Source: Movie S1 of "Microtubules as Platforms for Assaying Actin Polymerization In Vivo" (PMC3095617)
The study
The authors fuse candidate actin regulators to a microtubule-binding domain (MBD, from the C-terminus of human MAP4), express the fusions in cultured cells, and examine actin in these cells by light and electron microscopy.

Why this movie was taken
It is the live-cell test of the main construct, EGFP-MBD-VVCA. VVCA is the C-terminal part of murine N-WASP, which binds actin monomers and activates the Arp2/3 complex. A mouse melanoma cell (B16-F1, the line given in the methods) co-expresses this construct and mCherry-actin. The two panels show the same cell in greyscale: left, MBD-VVCA, a fusion designed to bind microtubules; right, actin. Imaging is widefield epifluorescence at 37°C. There are 30 frames; the printed clock reads 290 s in the last frame, and no number is visible in the first. An interval of about 10 s would fit, but is not stated for this movie. Scale bar 10 µm.

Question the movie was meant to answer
How are MBD-VVCA and actin each distributed in the living cell, how do the two patterns compare, and do they change over time?

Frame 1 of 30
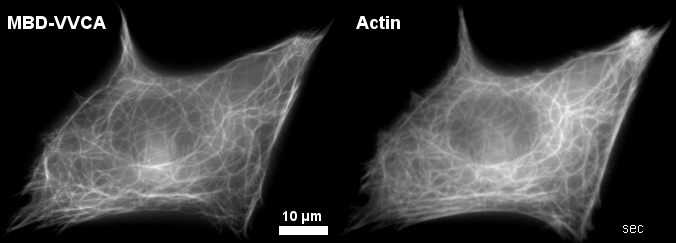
A B16-F1 melanoma cell normally keeps its two filament systems largely apart. Microtubules curve through the cytoplasm as tracks and supports, while actin builds contractile bundles and, in this line, broad lamellipodia whose branched filaments are nucleated by Arp2/3 under WAVE control at the membrane. The fusion tests whether location alone can redirect actin: MBD should dock on microtubules, and VVCA brings two monomer-binding V motifs plus the CA region that activates Arp2/3.

Already at the start, MBD-VVCA decorates long, curving, crossing fibres that wrap around and pass over or under the nucleus, as expected of microtubules, though tubulin itself is not labelled. Actin follows much of the same network, including the looping fibres beside the nucleus, an unusual layout for actin in these cells. Actin is relatively richer at one pointed corner, so the two signals are not simply copies, although some bleed-through cannot be excluded. The straight bundles along the concave edges may include ordinary stress fibres. No broad lamellipodium is evident; perhaps the construct diverts actin or Arp2/3 from the edge, but one cell without a control cannot show that.

The actin on these fibres could be Arp2/3-nucleated filaments or monomers held by the V motifs; light microscopy at this resolution cannot distinguish them.

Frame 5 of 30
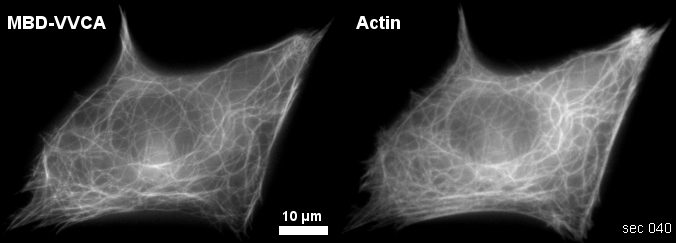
Over these 40 s the MBD-VVCA fibres mostly hold their courses. The loops beside the nucleus and the bundle beneath it persist, while individual fibres bend or shift slightly. Actin keeps the matching layout in the same places, so the shared pattern is sustained rather than a momentary overlap, though persistence alone does not exclude bleed-through.

In many cultured cells, free microtubule ends grow or shrink by several micrometres in this time. I cannot follow a clear case here, although overlapping fibres could hide ends. MAP4's microtubule-binding region can stabilise microtubules, so the construct may be damping their turnover, and an actin coat might stiffen or crosslink them. The small bends probably reflect motor or contractile forces.

A stable pattern does not mean static actin, because subunits could exchange on the fibres unseen. The outline barely changes and still shows no broad lamellipodium.

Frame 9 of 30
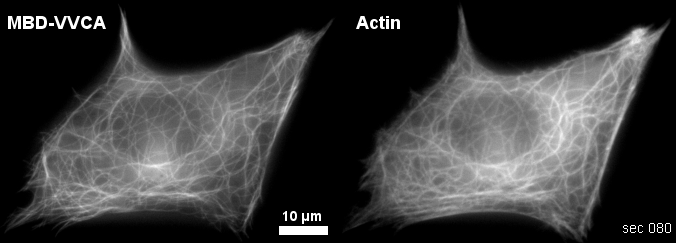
The network keeps its architecture for another 40 s, and most fibres are displaced rather than replaced. The curved fibres beside the nucleus flex slightly without straightening. A small exception lies just above the thick MBD-VVCA fibre: one of the faint fibres crossing there disappears, so the array can lose members, although that fibre could also have left focus. Contractile actin cables under tension tend to run straight, so the lasting curves suggest that this actin rides on microtubules rather than forming independent stress fibres.

Actin does not simply scale with the construct. MBD-VVCA is brightest just below the nucleus, whereas actin is stronger on the loops beside it and at the actin-rich corner. This weakens bleed-through as the sole explanation; local monomer supply, Arp2/3 or filament turnover might set how much actin each fibre carries.

At the opposite, tapering corner the cell starts to draw its spread fibres together: the taper's base narrows by about 1 µm in both signals, probably under contraction. I see no actin clouds or comet-like tails on the fibres. Any Arp2/3-driven assembly is probably kept short by capping or turnover, or has reached steady state.

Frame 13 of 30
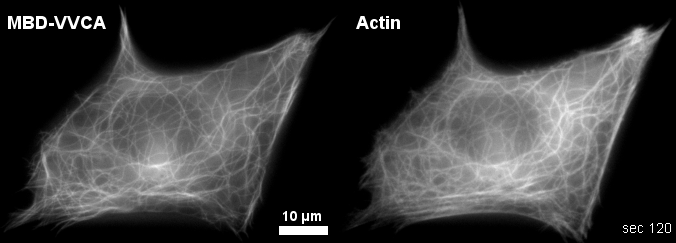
The cell now shows what happens to actin when its track shortens. Beside the upper nucleus, a thin arched MBD-VVCA fibre lets go of the fibre it had crossed, and its free end draws back by a little over 1 µm while its base stays put. Actin on the same fibre shortens with it, to within about 10 s. The likely event is microtubule depolymerisation, with the actin lost as its track disappears; a fibre tilting out of focus would be less likely to shorten so steadily from one end. This also argues that the actin depends on the track, because an independent cable should have remained.

Elsewhere the network flexes rather than rebuilds: the lens-shaped loop beside the nucleus changes its curvature slightly, but its fibres still meet and cross at much the same places. In lamellipodia, Arp2/3-built actin typically turns over within tens of seconds to a few minutes. If the actin here behaves similarly, microtubule-bound VVCA would have to keep renewing it; steady brightness cannot tell renewal from long-lived filaments.

The tapering corner continues to gather its actin into a narrower bundle. Actin stays continuous along the long side edge, where MBD-VVCA is patchier, so that bundle is probably an ordinary contractile one.

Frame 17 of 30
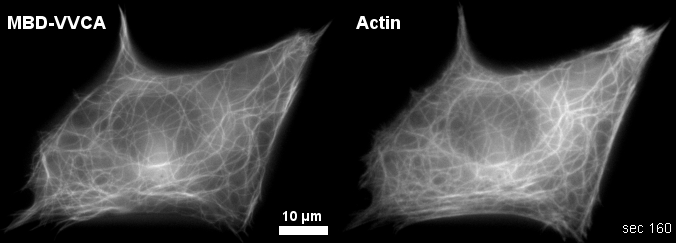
The cell finishes losing the arched fibre beside the upper nucleus. Its free MBD-VVCA end draws back by nearly another 2 µm over these 40 s, about 2–3 µm/min, until only the crossing fibres remain, and actin disappears from the same path within about one frame. Microtubules labelled in epithelial cells shorten at roughly 11–17 µm/min [PMC3610906], so if this is depolymerisation it is slow, perhaps damped by MBD binding or the actin coat.

Most of the shared pattern still only flexes. The thick MBD-VVCA fibre just below the nucleus stays in place, and thin fibres still rise from that region across the nucleus. Microtubules might gather there near the centrosome, but no centrosome marker is shown, and the cell's thickness would also add signal.

MBD-VVCA fibres also keep outlining a small ring, about 2–3 µm across, between the nucleus and the lower edge. Microtubules are stiff, so holding such tight curves would need forces or links along their length. An actin coat bridging neighbours might supply these, though crossing fibres pressed around an organelle could look the same.

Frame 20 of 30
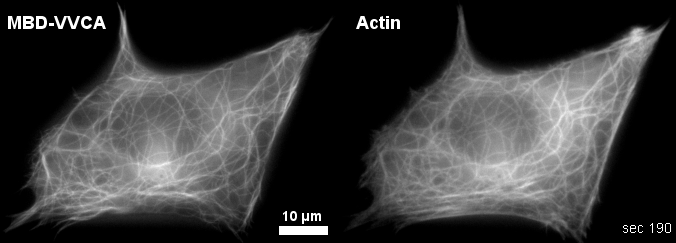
The cell rearranges its thin fibres over the nucleus in these 30 s. Fibres that had crossed at scattered points swing toward a common crossing just above the lower nuclear region, and actin shows the same convergence. Filaments that slide and zipper together, through motors or actin links between neighbouring microtubules, could do this; a centrosome moving into place is possible but unmarked. The matching movement in both signals suggests that actin is carried with the fibres. The thick fibre below the nucleus and the small ring hold their places, perhaps because bundling makes them harder to move.

The outline has also changed slowly since the start. The tapering corner, once a spread of separate fibres about 3.5–4 µm across at its base, is now a bundle about 1.5 µm wide, and the notch above it has deepened by 0.7–0.8 µm, while the concave edge below the nucleus has crept outward by roughly half a micrometre. That pattern fits local contraction and bundling at one corner, not protrusion; spreading B16-F1 lamellipodia commonly advance by micrometres per minute. Whether VVCA on microtubules has drawn Arp2/3 or monomers from the edge remains a guess, since some unmanipulated cells are also stationary.

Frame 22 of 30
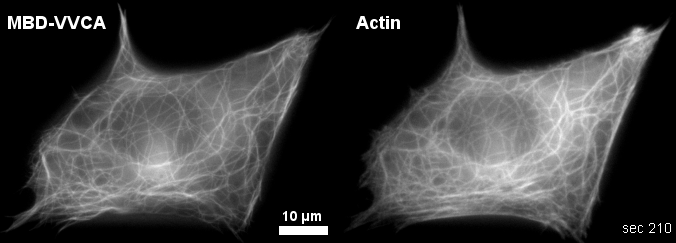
The cell completes the convergence over its nucleus: within these 20 s the thin fibres form a clear fan that meets at one small crossing, in both MBD-VVCA and actin. The loop beside the nucleus keeps its branch points. Actin looks a little brighter across the whole cell, but so even a change fits illumination or display better than new assembly on the tracks.

The lower concave edge shows best that the cell runs two actin systems side by side. Actin forms smooth, nearly parallel arcs right up to that edge, where MBD-VVCA is weaker and only thin, loosely curved fibres reach out from the bright ones further in. These arcs are probably ordinary contractile bundles, pulled between the corner adhesions and built without the construct. They show that mCherry-actin reports actin away from the construct, though they say little about bleed-through on the tracks themselves. They also suggest that any diversion of actin to microtubules is partial, leaving enough to maintain tension at the edge.

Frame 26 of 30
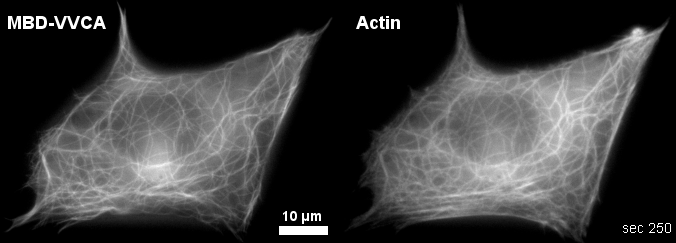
The cell shortens two more of its tracks. A nearly straight MBD-VVCA fibre running toward the actin-rich corner has a free end, which draws back by roughly 1 µm in 40 s, and a thin upright fibre over the lower nucleus detaches from the fan above it and loses more than 1 µm. Actin retreats along both, close to the MBD-VVCA end, again suggesting that it lasts only where its track does. Depolymerisation from one end is the simplest reading, although the upright fibre could partly be bending out of focus.

Not every end is active. Short MBD-VVCA fibres at the nucleus's lower flank also end freely, yet their tips stay within about 0.5 µm. In epithelial cells, microtubules grow or shorten at roughly 8–17 µm/min [PMC3610906], so turnover here looks slow but not stopped, probably damped by MBD binding, the actin coat, or both.

Whole-cell actin brightness merely fluctuates by a few per cent, so actin is not building up on the tracks. The actin spot at the corner persists without matching MBD-VVCA enrichment, probably marking edge or adhesion actin independent of the construct.

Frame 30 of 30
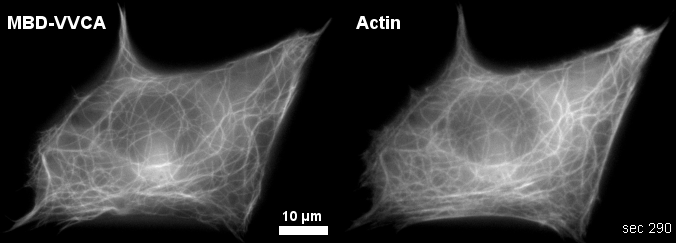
The cell ends the movie still losing and adding track. The straight fibre near the actin-rich corner shrinks by about 2.4 µm in these 40 s, leaving a stub, and its actin recedes behind the MBD-VVCA end with a lag of about 10–20 s. That short delay fits actin disassembling once its microtubule-bound VVCA is gone. Elsewhere, between the nucleus and the lower edge, a short MBD-VVCA fibre extends upward by roughly 2 µm in the last 30 s, with a faint actin line following; this is probably growth, though sliding is possible.

Most fibres, including the thick one below the nucleus, the ring, the loops and the fan, hold their places. Over nearly five minutes the system looks like a slowly changing, mechanically linked scaffold whose actin comes and goes with its tracks.

The brightest MBD-VVCA fibre carries no more actin than the dimmer loops, so the actin signal is not just a copy of the construct's. The simplest reading is that microtubule-bound VVCA recruits actin, leaving contractile edge bundles intact. Whether Arp2/3 builds filaments there needs electron microscopy, and a construct lacking CA would test its role.

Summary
The MBD half of the fusion should hold VVCA on microtubules, where VVCA can bind actin monomers and activate Arp2/3. In this B16-F1 cell, MBD-VVCA marks long, curved, crossing fibres from the first frame, and actin follows much of the same network, an unusual layout for these cells. Actin also forms edge bundles and a bright corner spot that MBD-VVCA does not match, so part of the actin probably remains outside the construct's control.

From 0 to 290 s the network changes slowly. Most fibres flex or shift, and those over the nucleus converge into a fan between about 160 and 210 s. A few fibres shorten from a free end (around 90–160 s and 210–290 s), and one short fibre probably grows in the last 30 s; actin follows each change. The tapering corner bundles from a 3.5–4 µm spread to about 1 µm, while no broad lamellipodium appears. The system looks like a slowly turning-over scaffold of microtubules whose actin depends on its tracks.

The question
The movie answers it largely. MBD-VVCA lies on a microtubule-like network and actin shares most of its fibres throughout, best seen in the loops beside the nucleus. The match is incomplete: actin is stronger in those loops, the corner and the lower edge arcs, while MBD-VVCA is strongest below the nucleus. Over time both patterns persist, and where a fibre end shrinks, actin is lost within about 10–20 s. In companion movies, cells with MBD alone or MBD-VV show fibres in the construct panel but little matching actin, which instead fills lamellipodia and spots. This makes bleed-through an unlikely main cause and points to the CA part. Tubulin is unlabelled here, and this movie cannot show whether Arp2/3 built the actin.

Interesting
1. Actin retreats with shrinking MBD-VVCA ends, at about 2–4 µm/min. Actin on the tracks may be short-lived and continually renewed by bound VVCA. I am fairly sure of the paired loss, less sure of the lag. Faster imaging with a tubulin or end-binding marker, and photobleaching of a stable fibre, would test it.

2. The network is far more persistent than in the companion cells: over 40 s the fibre pattern changes little here but substantially with MBD alone or MBD-VV. Actin links, rather than MBD binding alone, may slow the microtubules and hold tight curves such as the small ring. Confidence is moderate, because each condition is one cell and the control cells are spreading. Brief latrunculin treatment would test it.

3. The actin-rich corner shrinks to a compact spot, its brightest area falling from about 6 to 2 µm². Whole-cell actin signal does not fall, so bleaching alone is unlikely, and MBD-VVCA also drops there, so the corner may be thinning as an adhesion or ruffle disassembles. I am fairly sure of the change, but not of its cause; paxillin imaging would help.

